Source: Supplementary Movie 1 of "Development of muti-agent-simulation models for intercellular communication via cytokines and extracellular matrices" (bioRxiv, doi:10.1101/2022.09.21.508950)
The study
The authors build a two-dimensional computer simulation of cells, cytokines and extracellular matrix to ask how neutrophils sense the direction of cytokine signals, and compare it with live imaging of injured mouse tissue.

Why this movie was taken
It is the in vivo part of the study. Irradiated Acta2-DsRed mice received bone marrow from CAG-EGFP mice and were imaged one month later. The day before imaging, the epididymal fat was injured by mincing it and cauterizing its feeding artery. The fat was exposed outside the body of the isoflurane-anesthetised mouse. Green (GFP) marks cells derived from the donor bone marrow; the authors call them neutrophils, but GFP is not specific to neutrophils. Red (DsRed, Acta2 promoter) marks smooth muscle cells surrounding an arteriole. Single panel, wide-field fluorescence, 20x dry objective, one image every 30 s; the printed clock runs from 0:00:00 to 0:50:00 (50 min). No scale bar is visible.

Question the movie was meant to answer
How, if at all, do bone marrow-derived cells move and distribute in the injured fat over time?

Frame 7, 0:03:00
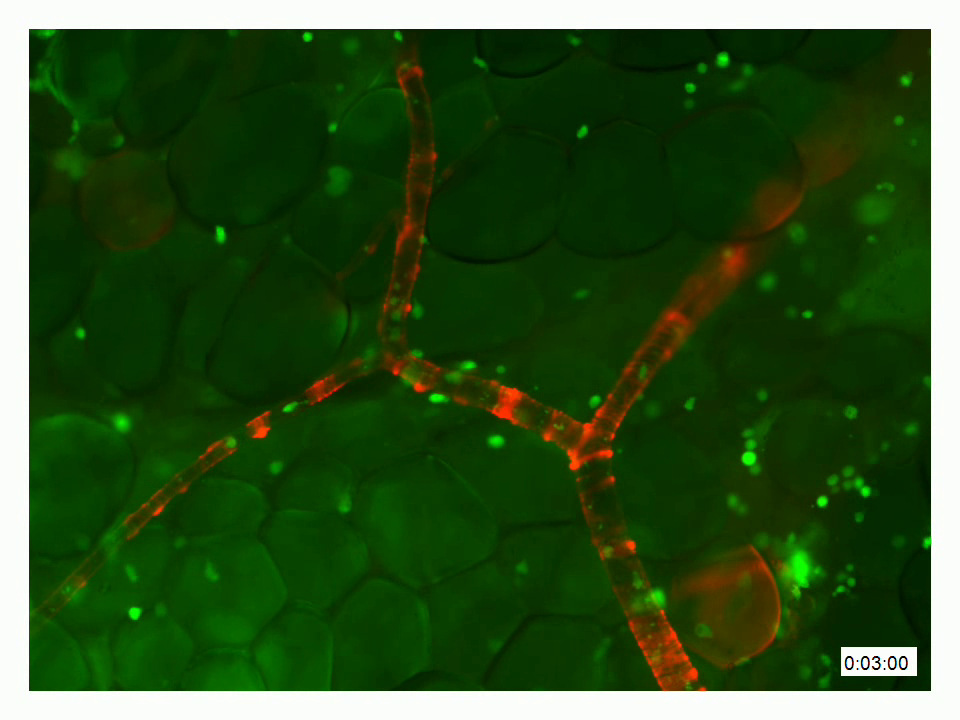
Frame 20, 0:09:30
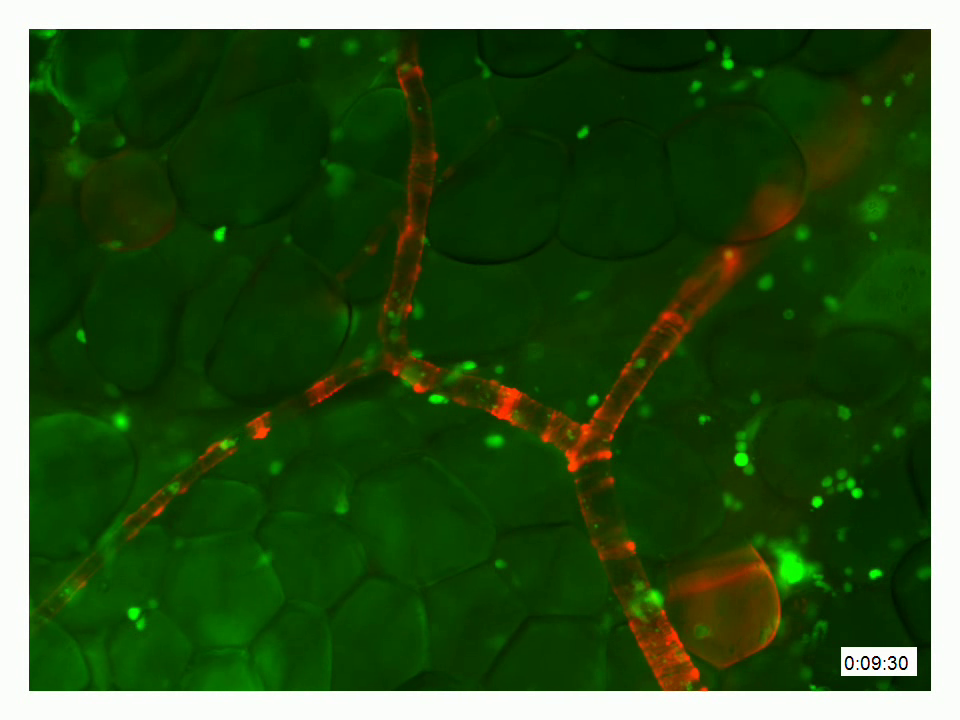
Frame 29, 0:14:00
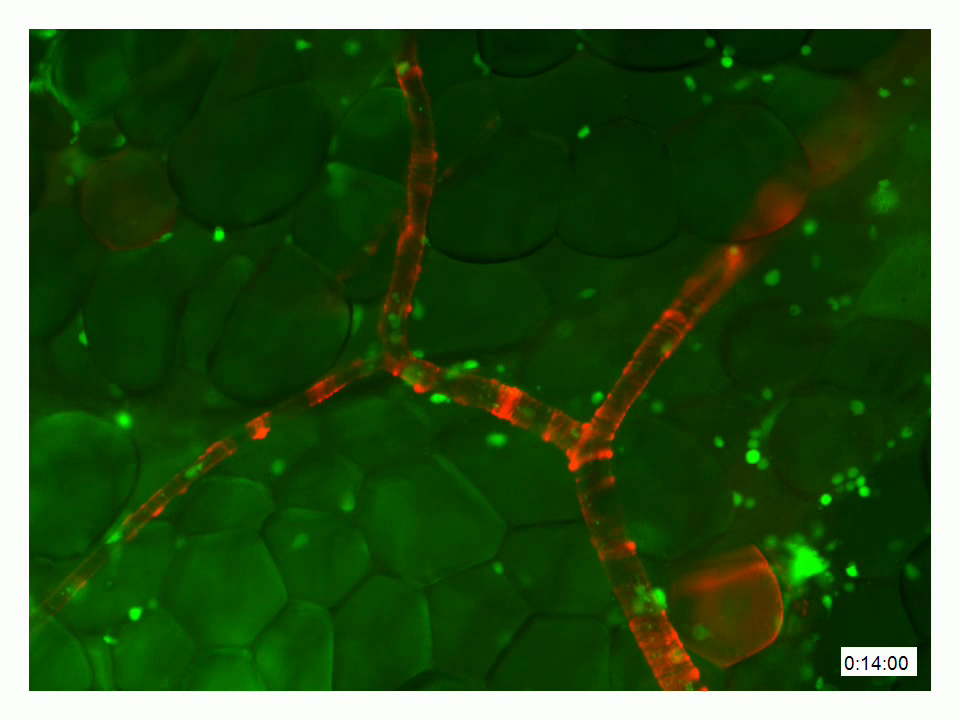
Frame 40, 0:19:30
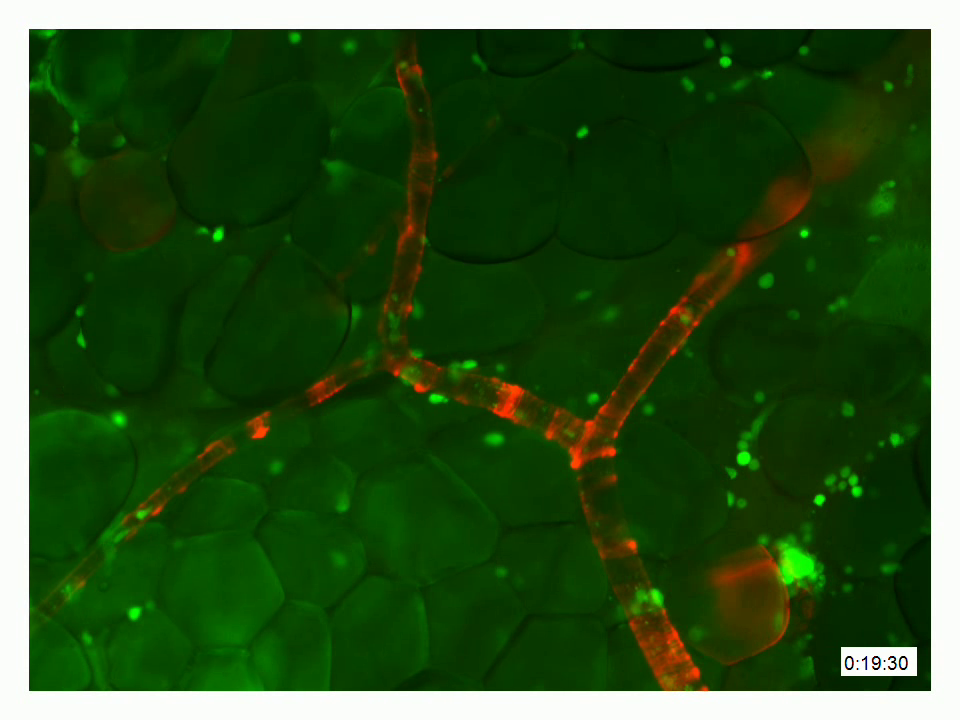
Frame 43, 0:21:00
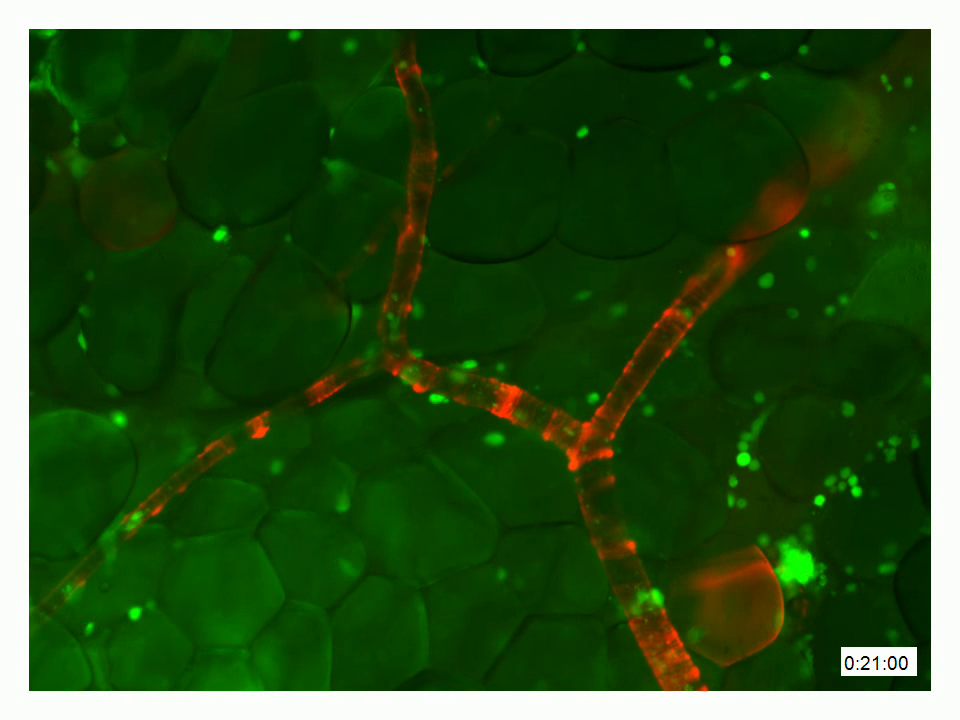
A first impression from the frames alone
GFP cells crawl slowly both ways along an arteriole whose upstream artery was cauterised. Seen: elongated GFP cells stay between the DsRed edges and travel along the vessel axis at crawling speed. One in the right branch goes toward the fork and then turns back, and left-branch cells move outward in file. Known: in inflamed tissue, leukocyte adhesion and crawling usually dominate in venules, because arteriolar flow is fast. Inference: the loss of feeding flow may let leukocytes crawl inside an arteriole, a route that perfused tissue would not offer. Crawling on the outer wall, guided by smooth muscle or its matrix, fits equally well in a wide-field image.

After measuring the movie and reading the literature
Immune cells crawl both ways along an arteriole
In one movie of injured mouse fat whose feeding artery had been cauterised, five bone marrow-derived cells crept along an arteriole while staying within its outline, going in both directions and at least two of them turning back, but the movie cannot prove that they were inside the vessel or that blood flow had stopped.

What cannot be tested comes first: there are no cross-sections, flow measurement, cell marker, sham or second movie. The lumen, the loss of flow and the role of cautery are therefore inferences, for five cells in one vessel of one animal.

The crawling itself is real. One day after epididymal fat was minced and its feeding artery cauterised, donor-derived GFP cells move along the arteriole while its red wall stays put. I measured five cells in all four segments. In the right branch a cell goes toward the fork until about frame 14, turns, and travels outward for 23 minutes. In the left branch two cells go outward in file, but the leading one turns at about frame 34 and the two approach head-on, overlapping at frame 44; whether they pass or bounce is unknown. Reversal is certain in two of five cells. Speeds of 6.5-13 pixels per minute, about 5-10 micrometres per minute if the whole 20x field is shown, fit leukocyte crawling. Opposed motion in one narrow vessel rules out carriage by net flow.

Are they inside? All five stayed within the smooth-muscle outline, and in the four tracks tested the centre never passed 0.6 of the radius, where a cell roaming the outer surface should often reach the edge. The test can fail: two cells moving outside the vessel did fail it, and one of them is blurred where it overlaps the vessel. This favours the lumen at about 65%, but a path within or under the wall remains possible in a wide-field image.

Has flow stopped? The evidence is weak. Fine specks shift toward the left fork in 16 of 16 overlapping windows in the middle segment and 15 of 16 in the trunk, but two of eight off-vessel strips gave larger one-sided shifts, the right branch was mixed, and the left branch was incoherent. A red particle crept about three times faster than the specks. Attached cells can also crawl both ways in perfused vessels, so their motion does not prove stasis.

The paper does not mention this. Its text concerns cells approaching clumps, and Figure 5 crops the branches away. The nearest published result I opened is a review of patrolling monocytes, which already places such crawling in arterioles and finds it mostly independent of flow direction in microvessels. What remains new is the setting: an injured arteriole after its feeding artery was cauterised. GFP marks all donor blood cells, so the cell type is open. Dextran and red-cell flow imaging, confocal cross-sections and a sham would decide.

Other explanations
1. In-wall, sub-endothelial or outer-surface crawling guided by muscle or matrix, about 25%. For: no depth information; abluminal neutrophil motility along pericytes is known in venules (PMC9672103, abstract only). Against: 5 of 5 cells confined, centred tracks, muscle-free gaps. The sub-endothelial form survives best.
2. Ordinary patrolling in a slowly perfused arteriole, with artery loss irrelevant, about 25% (a part of the 65% for lumen). For: speed, turning and indifference to flow direction are as published, and the stasis test is not clean. Against: only the speck creep in two segments.
3. Collecting lymphatic, about 5%. For: patchy muscle; neutrophils crawl in lymphatics at 4-6 um/min. Against: close circumferential rings in right branch and trunk; no valves seen.
4. Overlying venule or tissue, about 5%. Against: cells follow the bends of the outline in four segments.
5. Drift, focus change or passive flow as the cause of the tracks, below 1%. Against: still walls, opposed motion.

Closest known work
NEAREST: PMC5742122 (passages read), review of patrolling monocytes: patrolling is described in arterioles, capillaries, venules and carotid arteries; mostly independent of flow direction in dermal, mesenteric and kidney microvessels, downstream-biased in arteries; 9 um/min (kidney) and 17 um/min (dermis). Same: slow crawling either way, in arterioles too. Differs: perfused vessels, identified cells. Left as new: only the setting, an injured arteriole one day after cautery of its feeding artery.
PMC8485030 (passages read): looped, hairpin tracks independent of flow in microvessels; femoral artery 12 um/min.
PMC10503216 (passages read): cultured endothelium, half of neutrophils crawl against flow; includes a no-flow condition. In vitro.
PMC5347029 (passages read): neutrophils crawl inside lymphatics at 4-6 um/min.
PMC3610295 (passages read): after brain trauma, leukocyte adhesion in venules, little or none in arterioles.
PMC7251464 (passages read): related mincing plus artery ligation in fat; nothing found on crawling or on perfusion of the injured fat.
PMC9672103 (abstract only): abluminal motility along venular pericytes.

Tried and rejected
Drift, focus and passive carriage: rejected. Dot tracking: most of 14 seeds locked onto static features or wandered; only a few were useful. Speck correlation as proof of stasis: rejected as proof, because off-vessel controls also gave one-sided shifts. A first draft said the red particle moved at the specks' pace; it is about three times faster. Tracker L2b swapped cells after frame 44 and was not used. Automatic linking of all moving objects gave several mixed tracks. Quantitative depth from focus was not attempted.

